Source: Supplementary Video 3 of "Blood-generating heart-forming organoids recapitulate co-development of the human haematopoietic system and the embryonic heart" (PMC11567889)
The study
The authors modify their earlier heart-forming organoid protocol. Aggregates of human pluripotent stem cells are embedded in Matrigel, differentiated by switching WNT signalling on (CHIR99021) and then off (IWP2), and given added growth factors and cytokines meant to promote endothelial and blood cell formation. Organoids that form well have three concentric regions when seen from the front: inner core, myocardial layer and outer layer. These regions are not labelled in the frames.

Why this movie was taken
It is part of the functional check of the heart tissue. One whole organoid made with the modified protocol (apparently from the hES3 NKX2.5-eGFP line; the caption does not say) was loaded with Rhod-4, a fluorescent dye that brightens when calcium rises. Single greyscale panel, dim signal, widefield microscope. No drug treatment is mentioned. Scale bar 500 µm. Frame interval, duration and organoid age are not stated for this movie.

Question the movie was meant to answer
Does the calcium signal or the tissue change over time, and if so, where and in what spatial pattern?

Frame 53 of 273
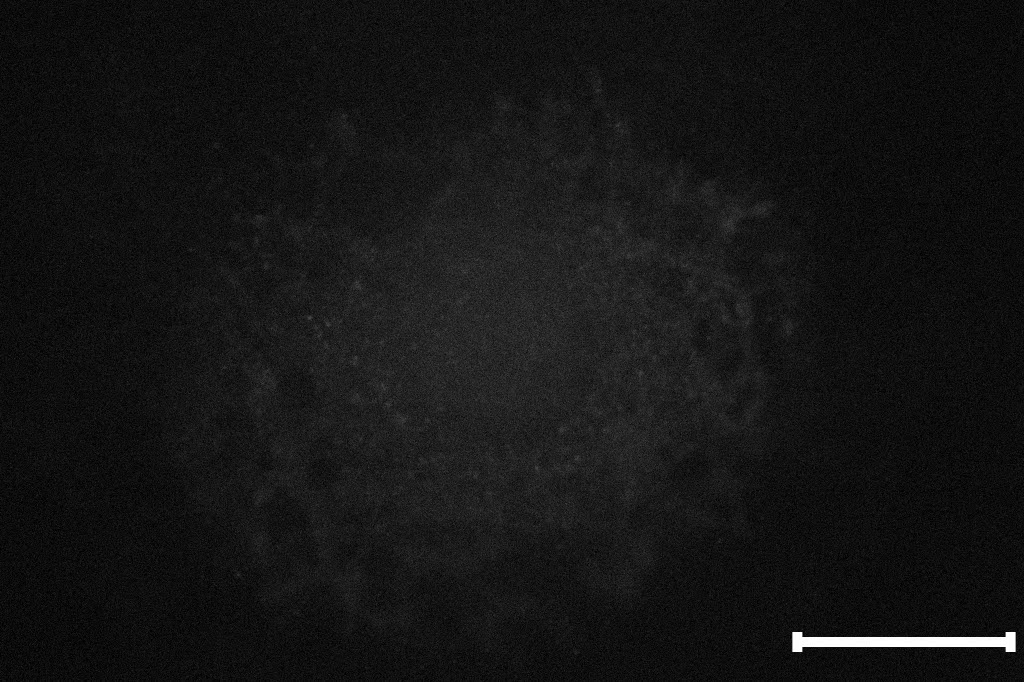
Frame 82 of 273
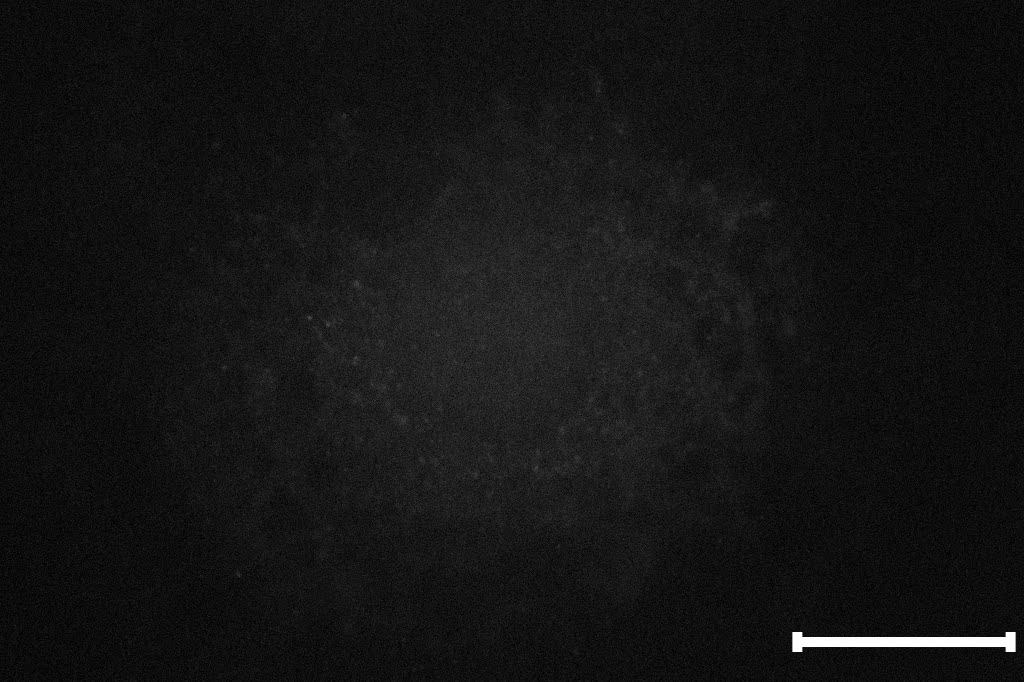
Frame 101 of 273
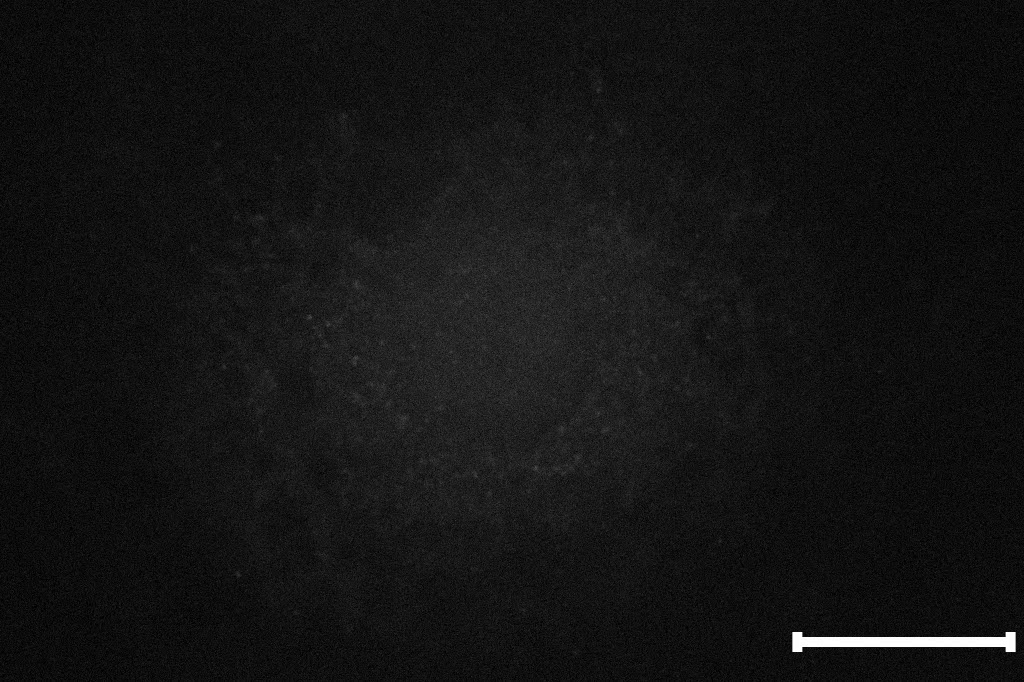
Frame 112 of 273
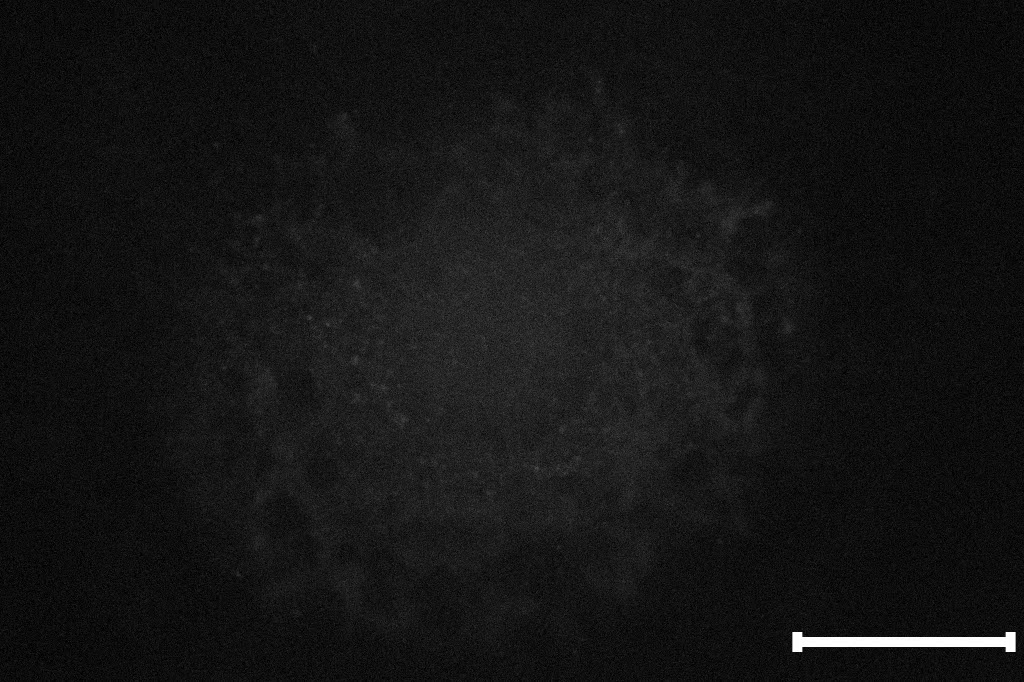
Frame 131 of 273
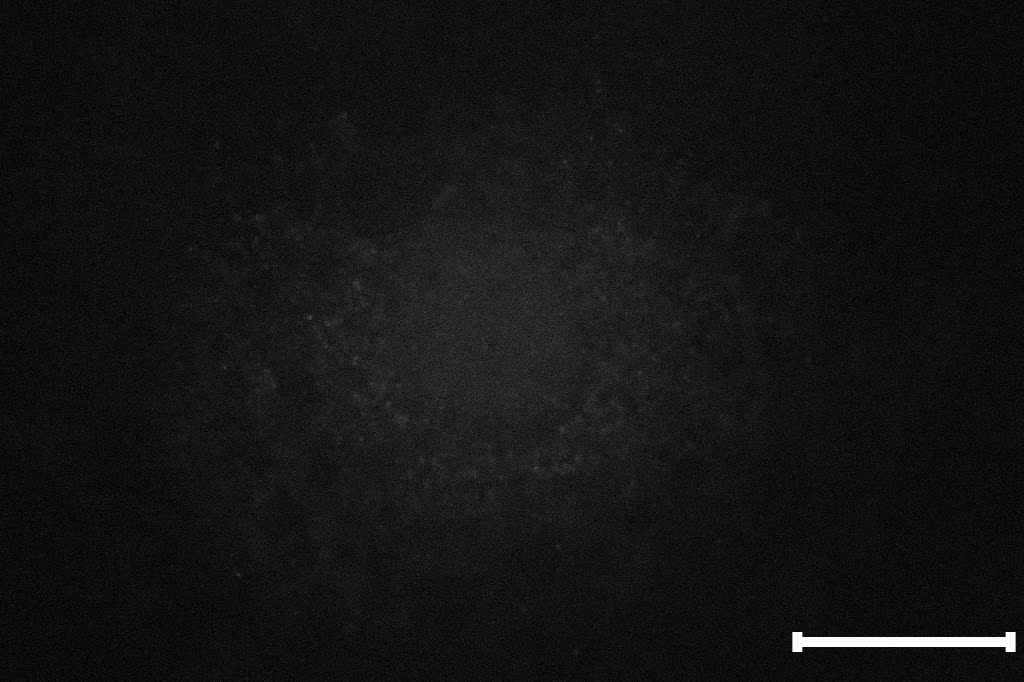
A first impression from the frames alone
Pacing seems to change in steps between roughly 25-frame and 29 to 30-frame cycles, with one early beat at the switch back. Seen: onsets near frames 1, 25, 51, 81, 110, 139, 169, 190, 215, 241 and 265 give two cycles near 25 frames, four near 29 to 30, one near 21 to 22, then three near 25. The long cycles come as an unbroken run and differ from one another by only about a frame, so this looks more like switching between two rates than random jitter or a drift. The starting rim stays the same throughout. Inference: the pacemaking site may have two discharge modes, two neighbouring sites may take turns in command, or an early discharge may have reset the rhythm. Ten intervals are too few to prove two modes, and dropped frames could shorten one interval.

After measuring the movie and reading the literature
Uneven heartbeat rhythm, but two rates not proven
A lab-grown heart organoid beats with uneven spacing, including one clearly early beat, while the waves keep the same path; ten intervals from one organoid are too few to show that it switches between two rates rather than wandering.

What is not shown comes first. Ten intervals from one organoid do not establish two beating rates, and nothing here tests the cause. That needs hundreds of timestamped beats, voltage mapping and drugs.

What is seen: the organoid in Video 3 fires eleven calcium waves. Each mapped wave starts at the upper right rim, crosses the ring in about 2.5 frames and fades over some 20 frames. Intervals are 24.6, 26.5, 30.2, 28.8, 29.0, 29.7, 21.5, 25.0, 25.7 and 24.1 frames, and rim regions agree to about 0.1 frame. Four of ten are long and consecutive; one of ten is early. One interval the first reader placed near 25 is 26.5, which narrows the supposed gap.

Could frame timing have made the pattern? The fading of calcium is a clock inside the tissue. It keeps pace within 4% in all ten usable cycles, where a frame-rate change would need about 15%. Two cycles deviate slightly more than their fit error, and one fits better with a single frame skipped. Cutting 4 or 8 frames from long cycles was detected in 24 of 24 controls, and the early cycle shows no such cut. Very small losses, or losses very late in a cycle, had no control. The overall pattern is most likely biological.

Two rates or wandering? One group describes the intervals as well as two (p=0.38). The order beats random shuffling (p=0.023) and white noise (p=0.043), which favours some structure. But correlated noise resembling that published for human cardiomyocyte aggregates steps as cleanly in about 22% of series. Memory between beats is not significant here (p=0.11), so the wandering account is also unproven.

Do sites take turns? Ten of ten mapped beats follow the same path (correlation 0.96-0.98), and the axis varies by under 5 degrees from zero. Well-separated sites are unlikely; close neighbours cannot be tested. The single early beat takes the usual path and is followed by a 25-frame interval without a pause, which suggests a self-reset (inference from one event).

Among four usable other movies, three are more irregular, one is steadier, and none shows a clean two-level pattern.

The source paper plots mean beats per minute (Extended Data Fig. 2a) and calls this video 'circular beating'. Beat-rate variability in stem-cell heart tissue is well documented, though one such set is steadier than this organoid. What remains new is small: uneven timing with a fixed mapped path in one organoid of this type.

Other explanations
1. Two-rate switching within one pacemaker site: about 15%. For: unbroken run of 4 of 10 long intervals, p=0.023 against shuffling. Against: mixture p=0.38; gap p=0.16 (normal) and 0.30 (uniform) with all ten, 0.07 and 0.17 without the early beat. Not excluded. 
2. Two well-separated sites taking turns: about 3%. Against: 10 of 10 activation maps alike, 4 of these after long intervals and 1 early. 
3. Two close neighbouring sites (inferred limit roughly 100 um): about 8%. Cannot be tested at this frame rate. 
4. Re-entry with variable revolution time (caption: 'circular beating'): about 2%. Against: front crosses in about 2.5 frames, then some 20 quiet frames, so it would need an unseen slow path. 
5. Dropped or uneven frames for the whole pattern: about 2%. Against: decay speed, constant delay, frame-removal controls. Untested: losses very late in a cycle; to explain the pattern these would have to recur in several cycles. 
6. Temperature or light exposure: not testable. A one-way drift does not fit, since the rate slows and then speeds up.

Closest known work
Nearest: PMC6403385 (opened), human iPSC-cardiomyocyte aggregates whose interbeat intervals have scaling exponents near 1 (long-range correlated). Same: intrinsic beat-interval fluctuation. Differs: electrode recordings, no organoid map, no step claim in the passages read. Left as new: only that intervals vary while the mapped path stays fixed in one blood-generating heart organoid (10 of 10 mapped beats). 
PMC6773847 (opened): hESC and hiPSC embryoid bodies, CV about 0.02-0.03, lower than here; cites Mandel 2012 as earlier. 
PMC9541716 (opened): murine cultures with shifting pacing focus; here no shift was seen. 
PMC8178324 (opened): hES cardiomyocyte clusters, interval mean and CV. 
PMC5106508 (opened): fractal intervals in hiPSC-cardiomyocytes. 
PMC8802108 (opened): drug-induced arrhythmic events. 
PMC8192303 (opened): parent organoid paper; circular or wavefront beating, no rhythm analysis in the passages read.

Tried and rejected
Repeated frames, motion, bleaching: not found. Frame-rate change and larger frame losses: rejected with 24 of 24 positive controls; losses of 1-2 frames or very late in a cycle remain open. Origin shift in long cycles or at the early beat: none found. Two-component mixture and gap tests: not significant. Step fit: p=0.023 against shuffling and 0.043 against white noise, but p=0.17 against AR(0.5) and 0.11-0.58 against correlated noise of beta 0.5-2. Memory test: lag-1 0.26, p=0.11. Video 4 interval extraction is unreliable. Search for two-rate switching in stem-cell cardiomyocytes: no close match among the results.

